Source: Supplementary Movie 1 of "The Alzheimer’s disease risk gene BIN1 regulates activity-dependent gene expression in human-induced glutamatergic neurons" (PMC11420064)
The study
The authors make neurons from isogenic human induced pluripotent stem cells, BIN1 wild type or knockout, by switching on ASCL1 in neural progenitors (ASCL1-hiNs). Human cerebral cortex astrocytes are added to support the neurons. They test what BIN1 does in neuronal activity and gene expression.

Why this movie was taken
It is part of real-time imaging of glutamatergic synapses. Neurons were transduced with the fluorescent glutamate sensor iGLUSnFr (shown in grey; its fluorescence reports glutamate) after 2 weeks of differentiation and imaged 2 weeks later. Movies 1 and 2 are described together as BIN1 wild type and knockout; by that order this one should be wild type, but no label in the frames confirms it. Single panel. The legend says 1000 frames played at 100 frames per second; this file has about 500. The acquisition interval is not given and there is no clock or scale bar in the frames.

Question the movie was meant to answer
Does the glutamate sensor signal change over time in this culture, and if so, where and how often?

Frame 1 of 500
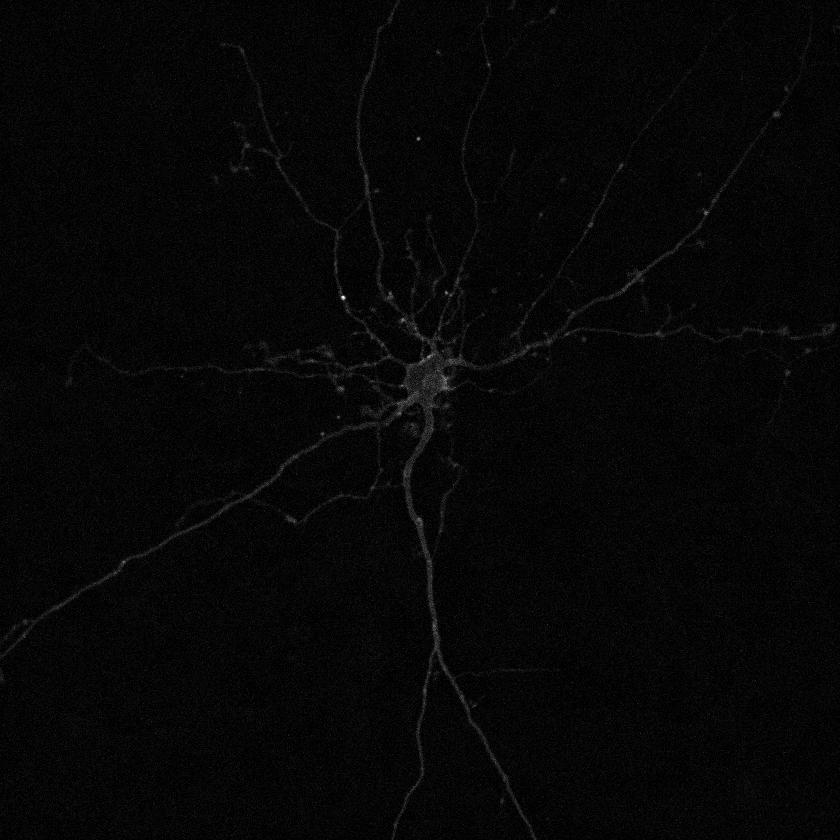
A single human induced neuron here displays the glutamate sensor over its surface, so it acts as a detector for transmitter reaching its membrane. ASCL1 drove its progenitor to become a neuron, and it has had about four weeks to mature alongside astrocytes. At a working glutamatergic synapse, an action potential or spontaneous fusion empties vesicles into the cleft. Glutamate then diffuses away and, as known from other work, astrocyte transporters clear it within milliseconds. iGLUSnFr is normally anchored facing outward and brightens when it binds glutamate, so release should appear as brief flashes, local for single sites or widespread for synchronous network activity. The movie probes where and how often that happens, presumably in wild-type BIN1 cells; the releasing partners and astrocytes are unlabelled and unseen.

The neuron is well polarised into a soma and many branching processes, including a thick trunk that forks far from the cell body, though no marker tells axon from dendrite. Sensor signal is dim and fairly even along soma and neurites, consistent with a low resting state. A few puncta stand out, the brightest on a thin neurite near the soma; one frame cannot tell whether these are release sites or clustered sensor protein.

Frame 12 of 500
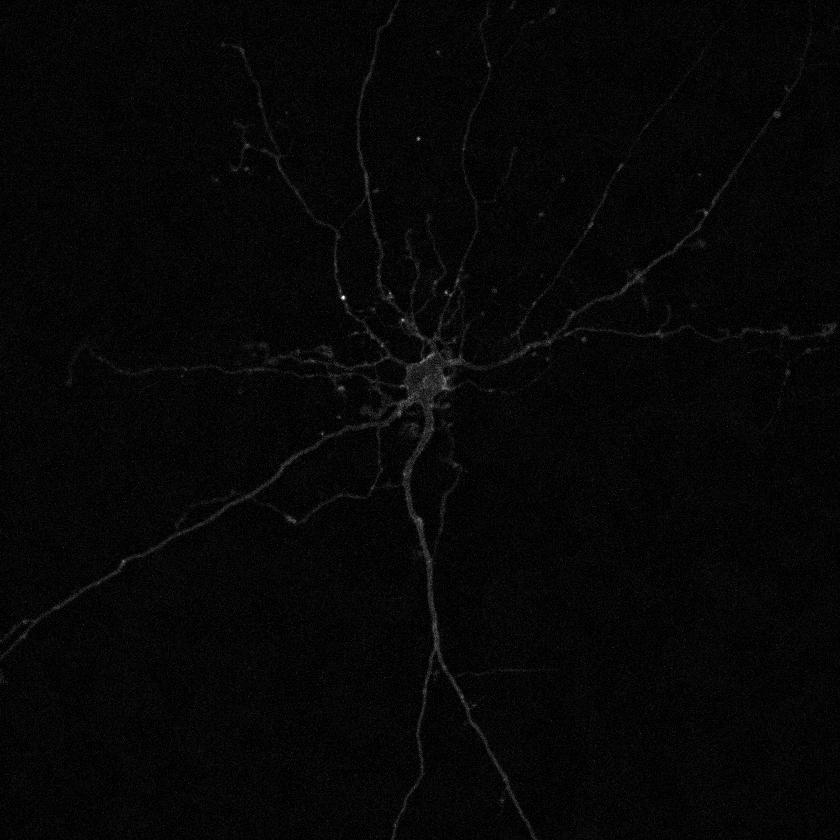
The neuron stays free of release events over this interval, but its resting sensor signal is not flat: it creeps up by about 3% across soma and neurites alike, while the cell-free background stays level. A synchronous burst of network input would lift the arbor abruptly and then let it fall; this is a slow, shared climb with no decay and no site that flashes. It could be the sensor's fluorescence settling under the newly started illumination, or ambient glutamate rising a little around the whole cell. The even spread favours the first, without proving it.

The brightest punctum, on the thin neurite near the soma, holds its place throughout. This weakens the idea that it is a single release event, because synaptic glutamate normally disperses and is cleared quickly. It is more probably a local concentration of sensor protein, in a varicosity, a membrane fold or an internal vesicle, although sustained glutamate there cannot be excluded without knowing the frame interval. Silence over so few frames says little about synaptic competence: the inputs may simply not have fired.

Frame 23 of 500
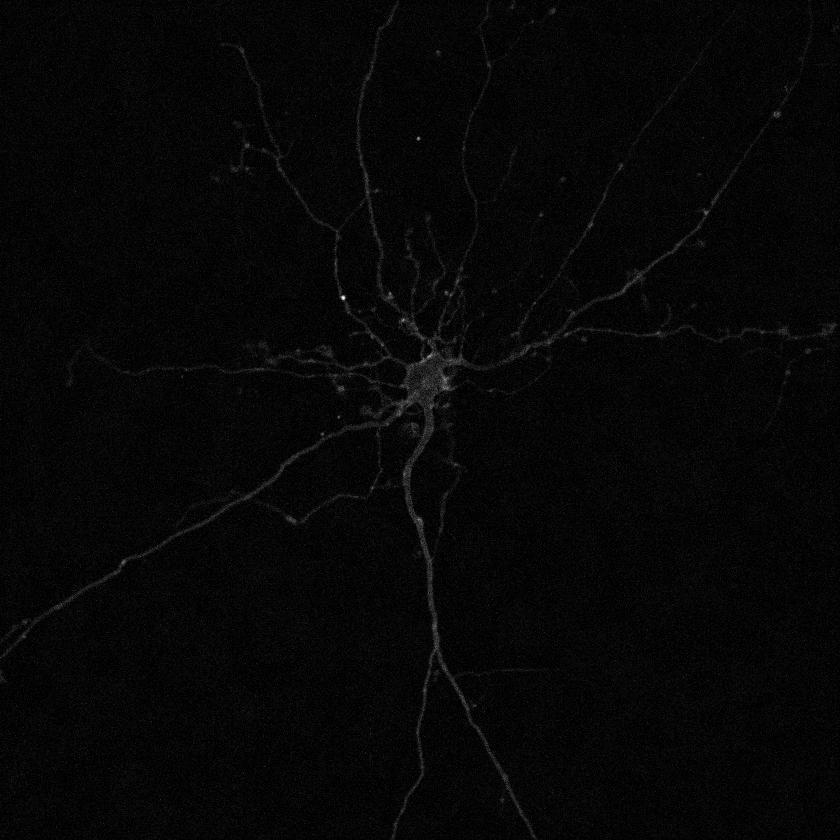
The neuron still receives no detectable release: neither the soma nor any neurite shows a glutamate sensor rise that comes and goes. A couple of the fainter puncta close to the soma look slightly dimmer at the end, but they flicker by similar amounts in between, so this is not evidence of glutamate being cleared.

The resting signal continues its slow climb and is now about 6% above its starting level. Soma, trunk and distant neurites share the rise in similar proportion, which fits a change in the sensor or its excitation better than release at particular synapses. A gradual gain in ambient glutamate remains possible, and the movie has no second signal to separate the two. Uptake by the added astrocytes should oppose such a gain, although they cannot be seen. The brightest punctum stays in place, adding a little weight to the clustered-sensor reading. If this culture is active, its release is either intermittent on a longer scale than these few frames or too small and brief to register.

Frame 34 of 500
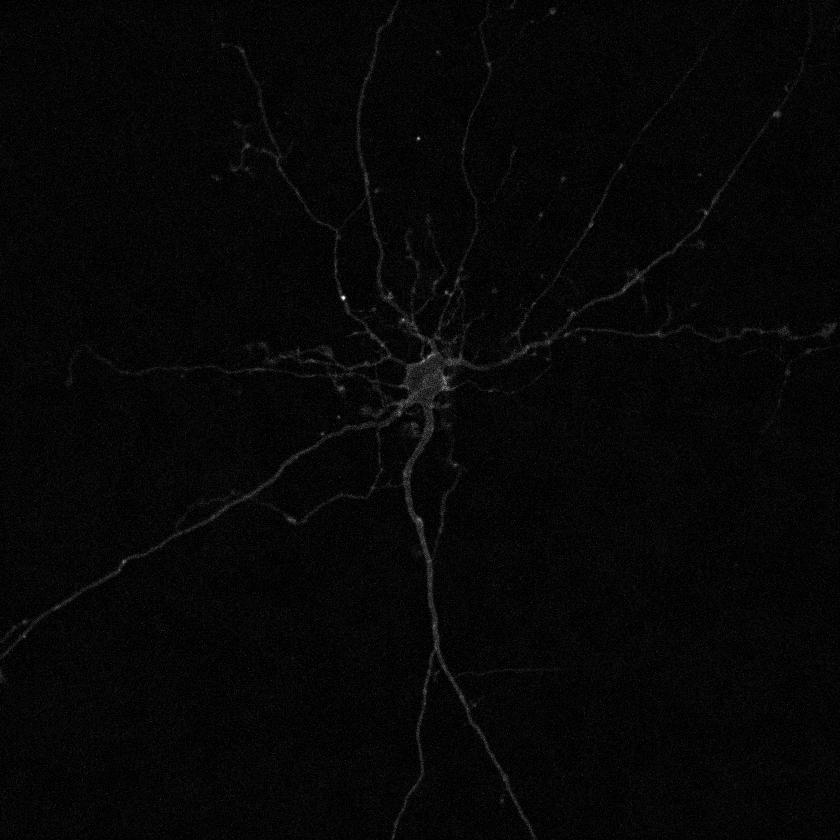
The neuron still shows no detectable glutamate release: the sensor holds its baseline along the soma, the thick forked trunk and the long neurites, and no site rises above frame-to-frame noise. The swellings on the long neurite and on the thin, bent branch beneath it keep their place and brightness, as does the brightest punctum near the soma. These swellings are therefore probably local thickenings or sensor-rich membrane, where more sensor gives more signal at the same low glutamate level.

With about 34 frames now quiet, continuous high-rate release onto this cell looks unlikely, at least for events large enough to see. Sparse firing with silent gaps would still fit, as would single-vesicle events that are lost in the noise or fall between frames. Without the acquisition interval, the silence cannot be turned into an event rate, and it says nothing yet about BIN1.

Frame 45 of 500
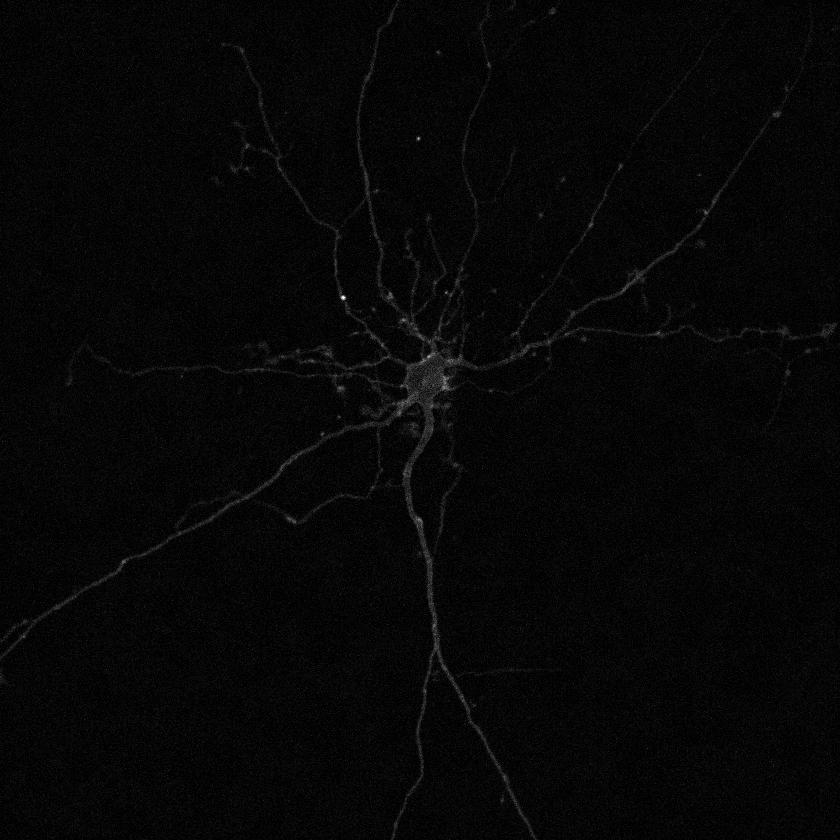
The neuron receives its first clear wave of glutamate: the sensor brightens across the whole arbor within about three frames, reaches a peak near frames 38 to 40, and is falling again by frame 45. The rise is small, about 9% over the arbor as a whole, close to 10% on the soma and on one long neurite but only about 5% on the distant fork and the neurites on the other side. The slightly brighter soma and trunk base at frame 45 are the tail of this event.

A fast rise followed by a slower decay, with all branches moving together, is what synchronous firing of many glutamatergic inputs should produce. Cell-free background does not change, the cell does not move, and the rise differs between branches, so a lamp flicker or focus shift is an unlikely cause. The uneven size could reflect where inputs are dense, or how much of the sensor faces the outside. Decay over several frames would combine clearance by diffusion and probable astrocyte uptake with the sensor's own lag; in other preparations, iGluSnFR signals outlast the free glutamate itself [PMC7255799]. The fine processes around the soma keep their form through the event.

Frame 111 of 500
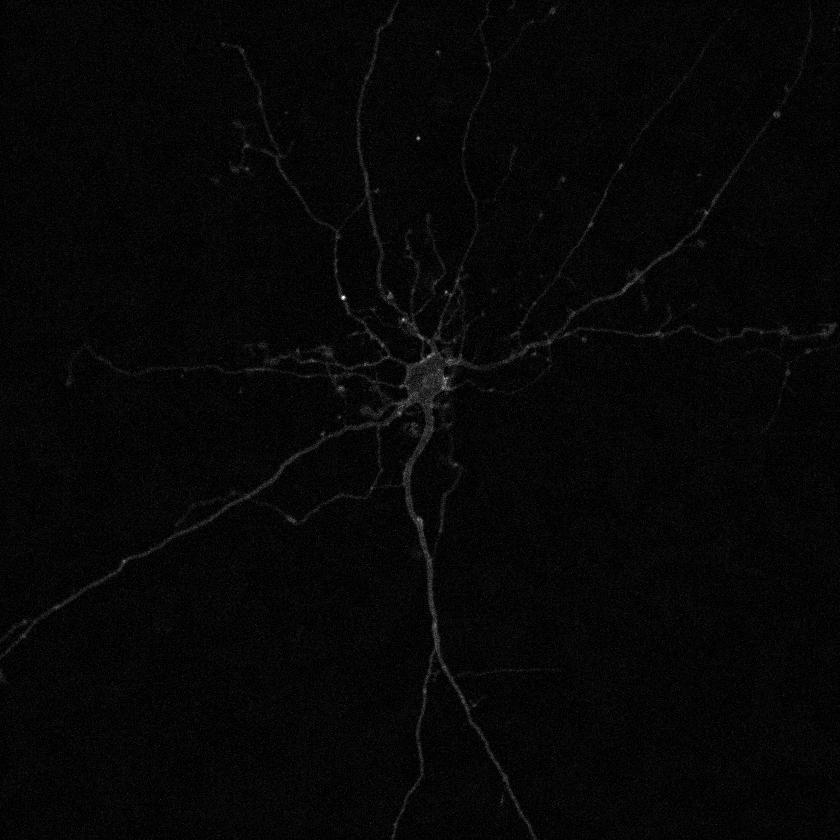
The neuron recovers from the first glutamate wave and then receives a second one: the whole arbor brightens again within a few frames, peaks near frame 76 about 8% above its resting level, and has lost half of that by frame 83. The two rises begin about 36 frames apart. Soma, trunk and the long neurites again rise together, and the soma and one long neurite again respond more strongly than the distant branches. This repeat supports recurrent synchronous input, probably network bursts, rather than a single chance event. Between the waves no site flashes on its own clearly enough to count, though small releases on thin, dim branches would be missed.

A separate change occurs inside one branch. A small sensor-rich swelling near a distal branch point, still until about frame 70, shifts a short way along its neurite toward the soma by about frame 110. A moving vesicle or organelle carrying sensor is the likely explanation. The resting signal is slightly higher than before the first wave, so bleaching is not eroding the response.

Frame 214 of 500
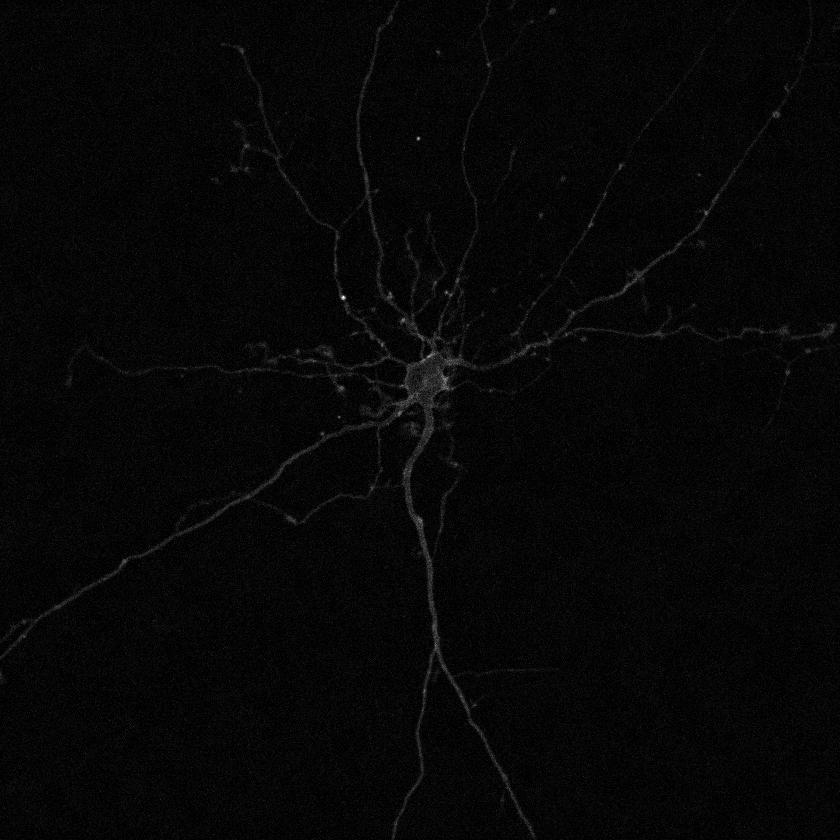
The neuron now receives glutamate in a regular series: three more arbor-wide waves peak near frames 117, 161 and 199, each about 8% above rest. Their rises begin 39 to 44 frames apart, and each wave is about ten frames wide at half height, so the neuron spends most of the interval at rest. With the two earlier ones, this makes five similar waves, each strongest on the soma, its nearby processes and the same long neurite. Such repeatable timing and pattern fit synchronous bursts of a network onto this cell. Human neurons grown with human astrocytes do form bursting networks, whose calcium waves stop when sodium channels are blocked [PMC5098163]; nothing was blocked here, so the link to firing is an inference.

The fine processes around the soma broadly keep their outlines once several frames are compared together, and a spot that looks double at frame 214 is no more than noise. The soma-side base of one thick neurite has grown brighter than the general baseline since the start, probably through local gain of sensor. Single-site release remains unresolved.

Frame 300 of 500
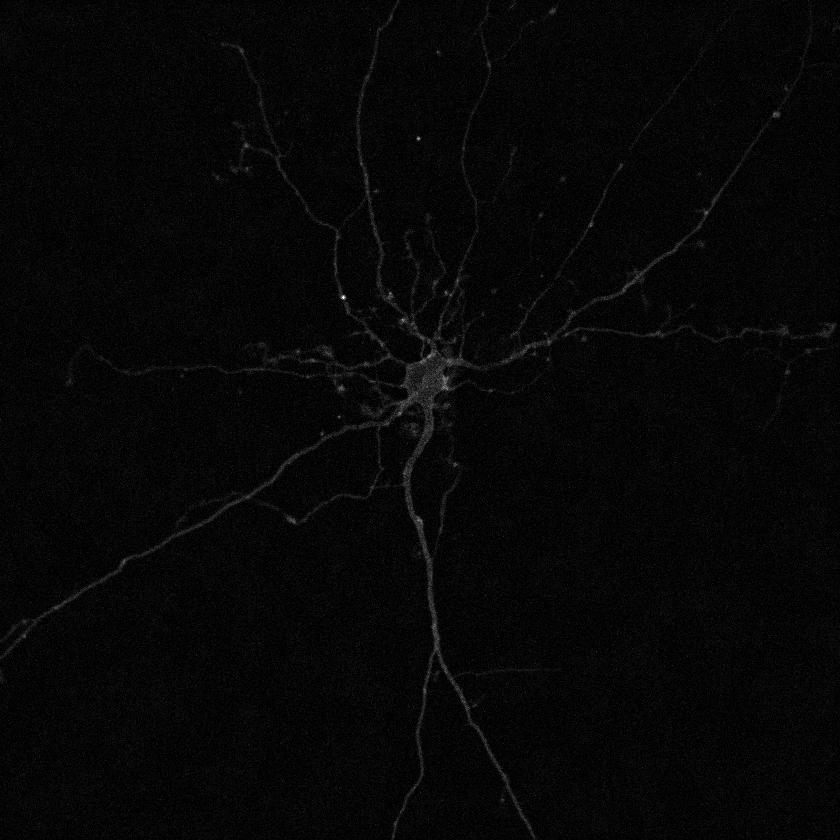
The neuron continues to receive synchronous glutamate, with two more arbor-wide waves peaking near frames 240 and 283. Each rises in a few frames to about 8% above rest and decays more slowly, and the gap between them, about 44 frames, is within the range already seen. All main branches reach half of their rise within about one frame of each other, so no spread along the cell can be resolved. That fits many inputs firing almost together; a slow wave creeping through the dish would look different, provided the frame interval is short. Wave size has not declined, which suggests that the releasing terminals recover between bursts.

Structural change is limited. On the neurite carrying the brightest punctum, the thick bright part of a short side twig is beginning to dim while its thin tip shows slightly better, so the twig looks longer and more tapered. Redistribution of membrane or a small tilt out of focus could cause this. The other fine processes, including the bend of the slender branch beside the trunk, hold their form.

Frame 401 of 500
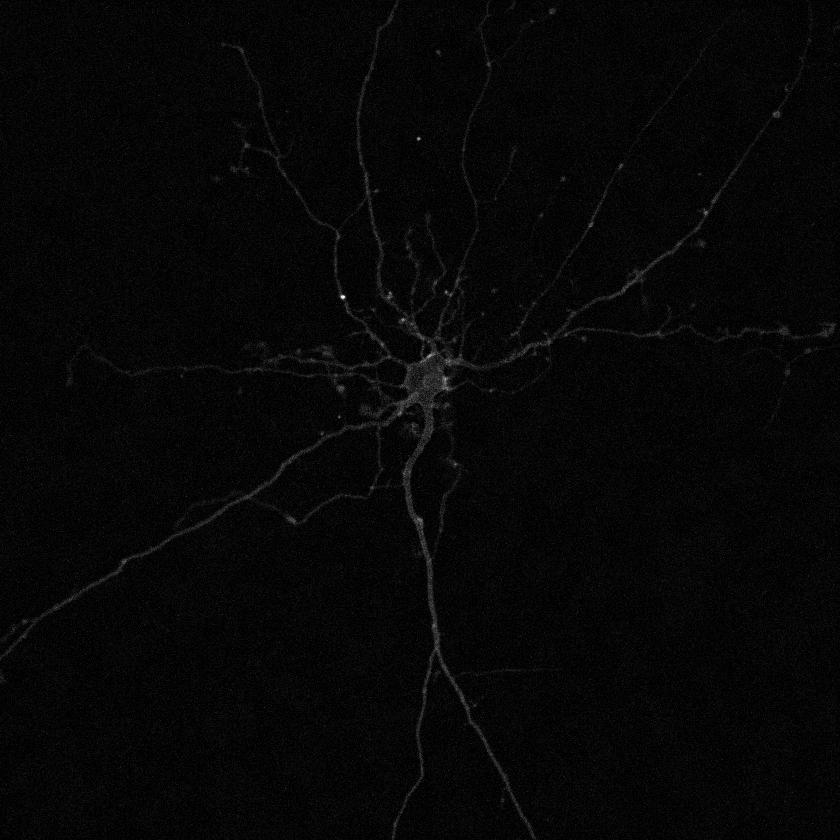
The neuron keeps receiving regular glutamate waves, with two more peaking near frames 329 and 372, about 8% above rest over the arbor. Their rises begin about 44 frames apart. The soma and one long neurite again gain about 10%, the trunk about 6% and the distant fork about 3 to 4%. This fixed ranking suggests that the same set of inputs, or the same distribution of surface sensor, shapes every wave. The resting level between waves is steady, so glutamate is not accumulating detectably from one wave to the next.

A slower, local change appears at the bend of the slender branch beside the trunk, where a bright spot gains about 15% and becomes larger. It does not decay as release should, so it is probably sensor-bearing membrane or an organelle collecting there. The side twig near the brightest punctum continues to lose its thick, bright middle. Overall sharpness is unchanged, which argues against a general focus shift, and the soma's rim patches keep nearly the same level.

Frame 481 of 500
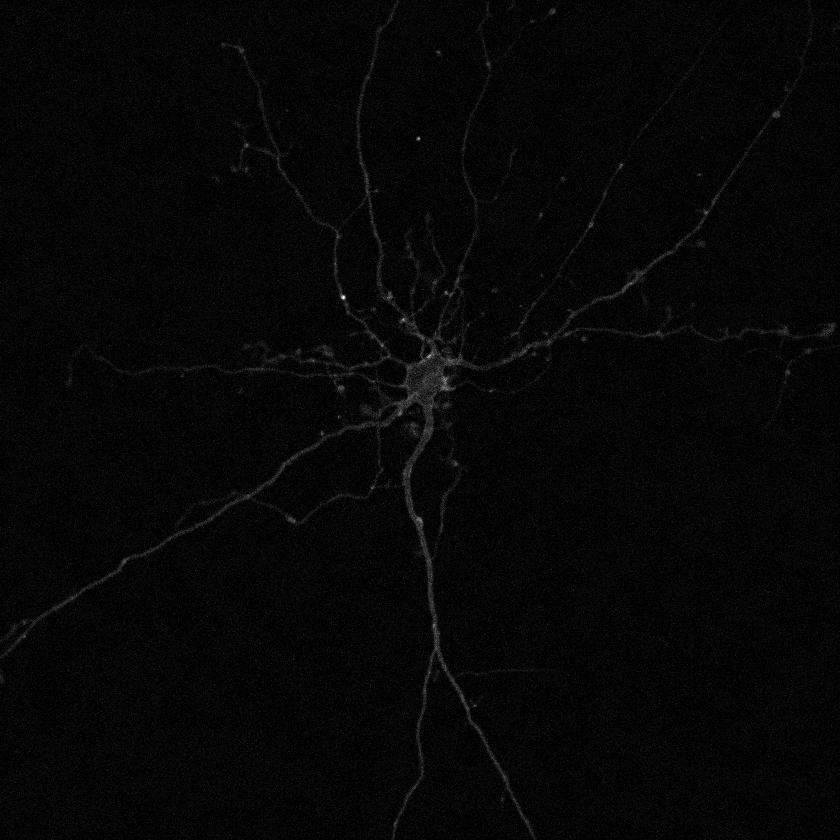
The neuron receives two further glutamate waves, peaking near frames 415 and 458, and is back close to rest by frame 481. Both lift the whole arbor by about 8%, begin about 42 frames apart, and repeat the earlier pattern of strong soma and weaker distant branches. Neither the height nor the spacing shows fatigue. In other cortical cultures, changing astrocyte glutamate uptake alters synchronous bursting [PMC8153059], so the unseen astrocytes may help to set this rhythm; that is a guess here.

The bright patches on the soma's rim are still present and brighten with each wave before returning to their own level. They are therefore sensor-rich membrane that also senses glutamate, and not brief release spots. The spot at the bend of the slender branch stays bright and grows a little more, which again fits slow gathering of sensor. The tangle beside the trunk's base changes little. Release at single synapses is still not separable from the shared waves.

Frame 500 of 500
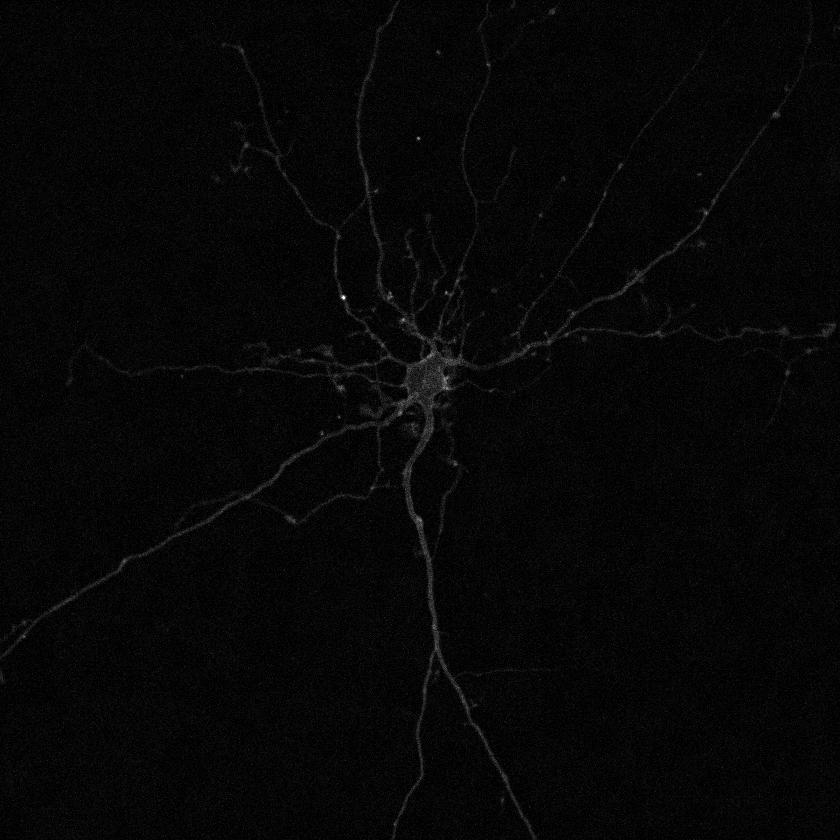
The neuron ends the recording at rest between glutamate waves. The sensor drifts down slightly as it settles after the last wave, and no new rise starts. By frame 500 the cell is about as far past the start of that last wave as the longest earlier gap, so another wave could have been due; the silence is too short to show that the rhythm has stopped.

The bright patches on the soma's upper rim and on its opposite side both persist. The upper one looks weaker in the final frame by no more than its usual flicker, so no membrane fold has moved and no local glutamate has been lost as far as this interval shows. The brightest punctum and main neurites are also unchanged, and the resting level remains above where it began, so severe bleaching or deterioration has not occurred.

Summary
This neuron carries glutamate sensor on its surface, and the sensor reports repeated, synchronous waves of glutamate. Over frames 1 to about 30 the resting signal climbs slowly and fairly evenly, by about 6%, probably because the sensor settles under illumination, although a rise in ambient glutamate is not excluded. From frame 36 the whole arbor brightens eleven times, peaking near frames 40, 76, 117, 161, 199, 240, 283, 329, 372, 415 and 458. Each wave rises within a few frames to about 8 to 9% above rest and decays more slowly, with a width of about ten frames at half height. The soma and one long neurite gain about 10%, the trunk about 6%, and the distant fork and opposite neurites about 4%.

Synchronous firing of many glutamatergic inputs is the best explanation, followed by diffusion and probable uptake by the unseen astrocytes. The sensor itself prolongs the signal: in other preparations it outlasts free glutamate and can slow its uptake [PMC7255799].

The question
Answered for this cell: yes, the sensor signal changes over time, across the whole arbor, eleven times in the 500 frames of this file. The waves start 36 to 45 frames apart, 42 on average, and main branches rise within about one frame of each other. Cell-free background stays flat, focus and position do not shift, and the relative rise differs between branches, so illumination, focus or compression is an unlikely cause. Glutamate is therefore the likely cause, but no blocker or binding-dead sensor was used to prove it.

No isolated single-synapse flash stands out between the waves. Strong flashes on bright neurites should have been seen; weak ones, or those on thin branches, would be missed. Without the acquisition interval there is no rate in seconds. The companion movie, presumably the knockout, shows ten similar waves about 51 frames apart, but one cell of each, with unconfirmed genotype, shows no BIN1 effect.

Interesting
First, the waves are regular and do not shrink. They could be network bursts paced by excitation and recovery, or input from one rhythmically bursting partner. Confidence in the waves is high; in a network origin, moderate. Human neuron and astrocyte cultures do form synchronised networks sensitive to tetrodotoxin and glutamate-receptor block [PMC5098163]. Applying these here, while recording neighbouring cells and using a glutamate-binding-dead sensor, would test it.

Second, the relative rise is about two to three times larger on the soma and one long neurite than on the distant fork. This could map input density, or reflect differences in how much sensor is exposed at the surface. Confidence in the difference is high; in its cause, low. Saturating glutamate to calibrate each branch, then staining for presynaptic terminals, would separate them.

Third, sensor-rich structures change slowly apart from the waves. A swelling near a distal branch point moves toward the soma between about frames 70 and 110, a spot at a branch bend grows from about frame 320, and the thick part of one twig fades after about frame 250. Vesicle or organelle movement and membrane redistribution are likely, with moderate confidence; local focus change could contribute to the last. Z-stacks with organelle and membrane markers would test this.

